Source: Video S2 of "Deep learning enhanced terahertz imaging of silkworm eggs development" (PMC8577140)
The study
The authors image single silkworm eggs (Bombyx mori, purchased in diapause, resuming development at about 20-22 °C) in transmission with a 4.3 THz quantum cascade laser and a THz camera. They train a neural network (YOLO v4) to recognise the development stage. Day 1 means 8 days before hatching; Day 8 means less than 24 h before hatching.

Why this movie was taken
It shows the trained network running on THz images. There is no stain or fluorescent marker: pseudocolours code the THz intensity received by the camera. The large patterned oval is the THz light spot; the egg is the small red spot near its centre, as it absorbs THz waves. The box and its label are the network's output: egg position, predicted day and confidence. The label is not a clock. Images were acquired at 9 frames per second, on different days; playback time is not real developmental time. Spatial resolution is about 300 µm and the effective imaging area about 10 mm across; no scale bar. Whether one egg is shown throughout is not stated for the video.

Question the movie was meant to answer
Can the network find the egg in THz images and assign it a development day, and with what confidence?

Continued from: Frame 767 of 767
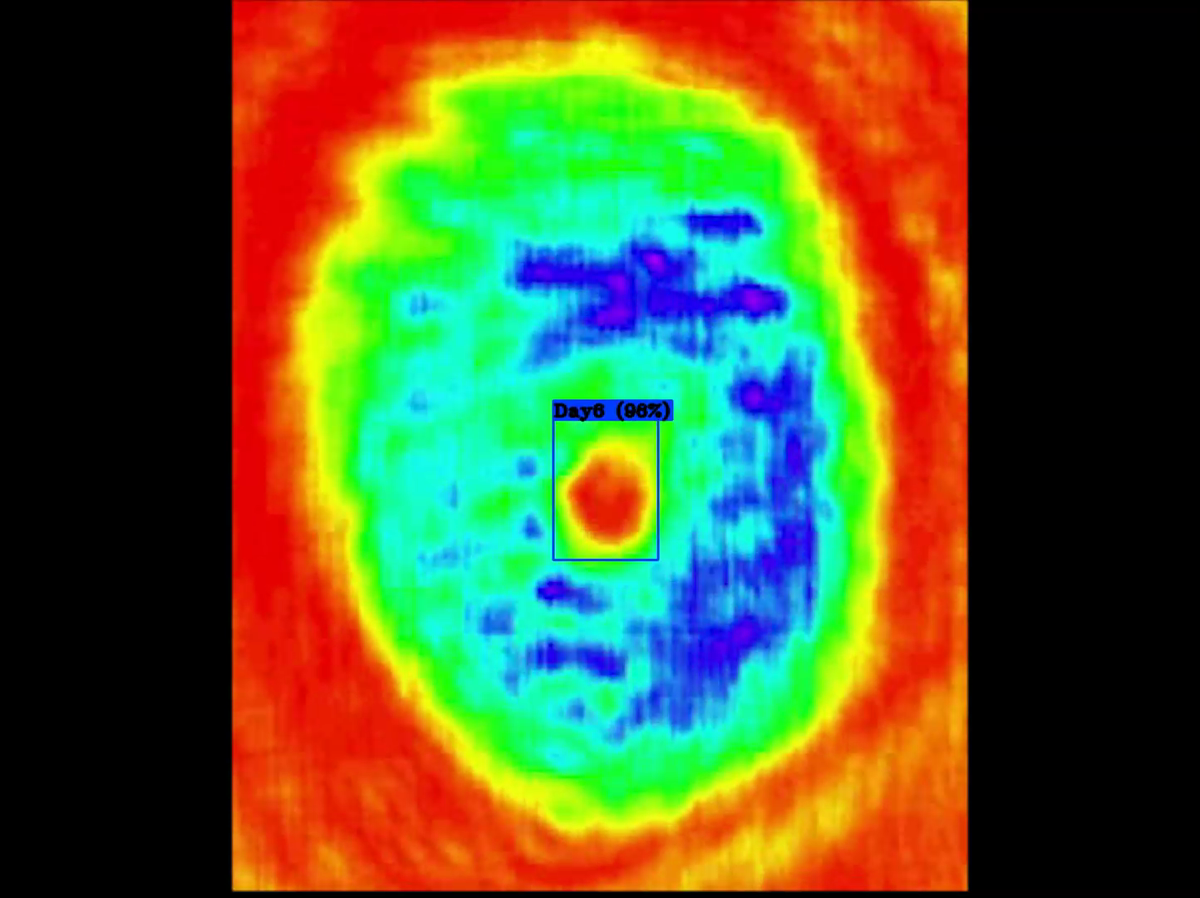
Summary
A silkworm egg encloses embryo and yolk in a stiff chorion, with a waterproofing lipid layer, that exchanges gas but slows water loss. Inside, the embryo generally turns yolk into tissue over days, and because water absorbs terahertz strongly, the egg casts a shadow without a stain. Here that shadow stays compact and dark from frame 1 to frame 767, so the contents remain wet and no hatching is seen. The dominant call rises in clean steps: Day 1 until frame 141, Day 2 from 143, Day 3 from 285, Day 4 from 429, Day 5 from 571 and Day 6 from 717 to the end.

The first five runs are nearly equal in length, and shape and beam change between neighbouring views inside each, so the movie is probably a set of separate pictures sorted by recording day and shuffled within it. The core changes shape faster than a chorion allows, which fits this. After allowing for beam brightness, the core shows no trend in size or darkness across the runs. No embryo, organ or turning movement is resolved. Frame numbers give order only, not developmental time.

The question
The movie answers this partly. The network draws a box near the egg in nearly every view and assigns a day, often at 95-100%. About 83% of views carry the dominant call of their run; if the runs are the true days, that is roughly the accuracy, but true ages are not shown. The remaining calls are not always hesitant: Day 4 at 99% (131), Day 7 at 99% (505), Day 8 at 98% (605) and Day 7 at 100% (765) each last one view. In a few views (103, 193, 525) two ages are proposed for one egg.

Location is weak. Across the movie the box does not follow the egg's small changes of position: box and egg positions are almost uncorrelated, and the average distance between them is what random pairing would give. At frame 343 the whole image is shifted and the box stays behind, missing the egg. Either the network mainly learned that the egg lies near the middle of the beam, or boxes and pictures are out of step; in the second case a call cannot be tied to the egg shown with it. The movie ends in the Day 6 run, so its isolated Day 7 and Day 8 calls do not test the last days.

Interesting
1. The light may carry the age. With the egg and its surroundings hidden, the beam pattern alone is enough to place about 63% of views in the right run, against about 34% from the egg's core alone and about 20% by chance; the Day 6 run is also the brightest. Each day's recording probably had its own illumination, which the network could have learned. I am confident that the beam differs between runs, but not that the network uses it. Masking the beam, or imaging eggs of all ages in one session, would test this.

2. The egg stays strongly absorbing from the Day 1 to the Day 6 run. Its water may be largely conserved while yolk becomes tissue, helped by metabolic water. In the companion movie, labelled by day, the egg still absorbs at Day 8, and the hatched larva absorbs strongly too, as expected if the water leaves with the larva. I am moderately sure that the egg stays wet, but not that its water content is constant. Weighing eggs daily under calibrated illumination would test this.

3. Absorption is uneven, as at frame 215 and in the crescents at 441 and 521, but more than nine views in ten are paler toward the same end in every run, and a paler centre occurs in about half the views at all called ages. Fixed light or placement is likelier than embryo and yolk; my confidence in an embryonic cause is low. Rotating one egg, and imaging a water-filled model of the same shape, would separate these.

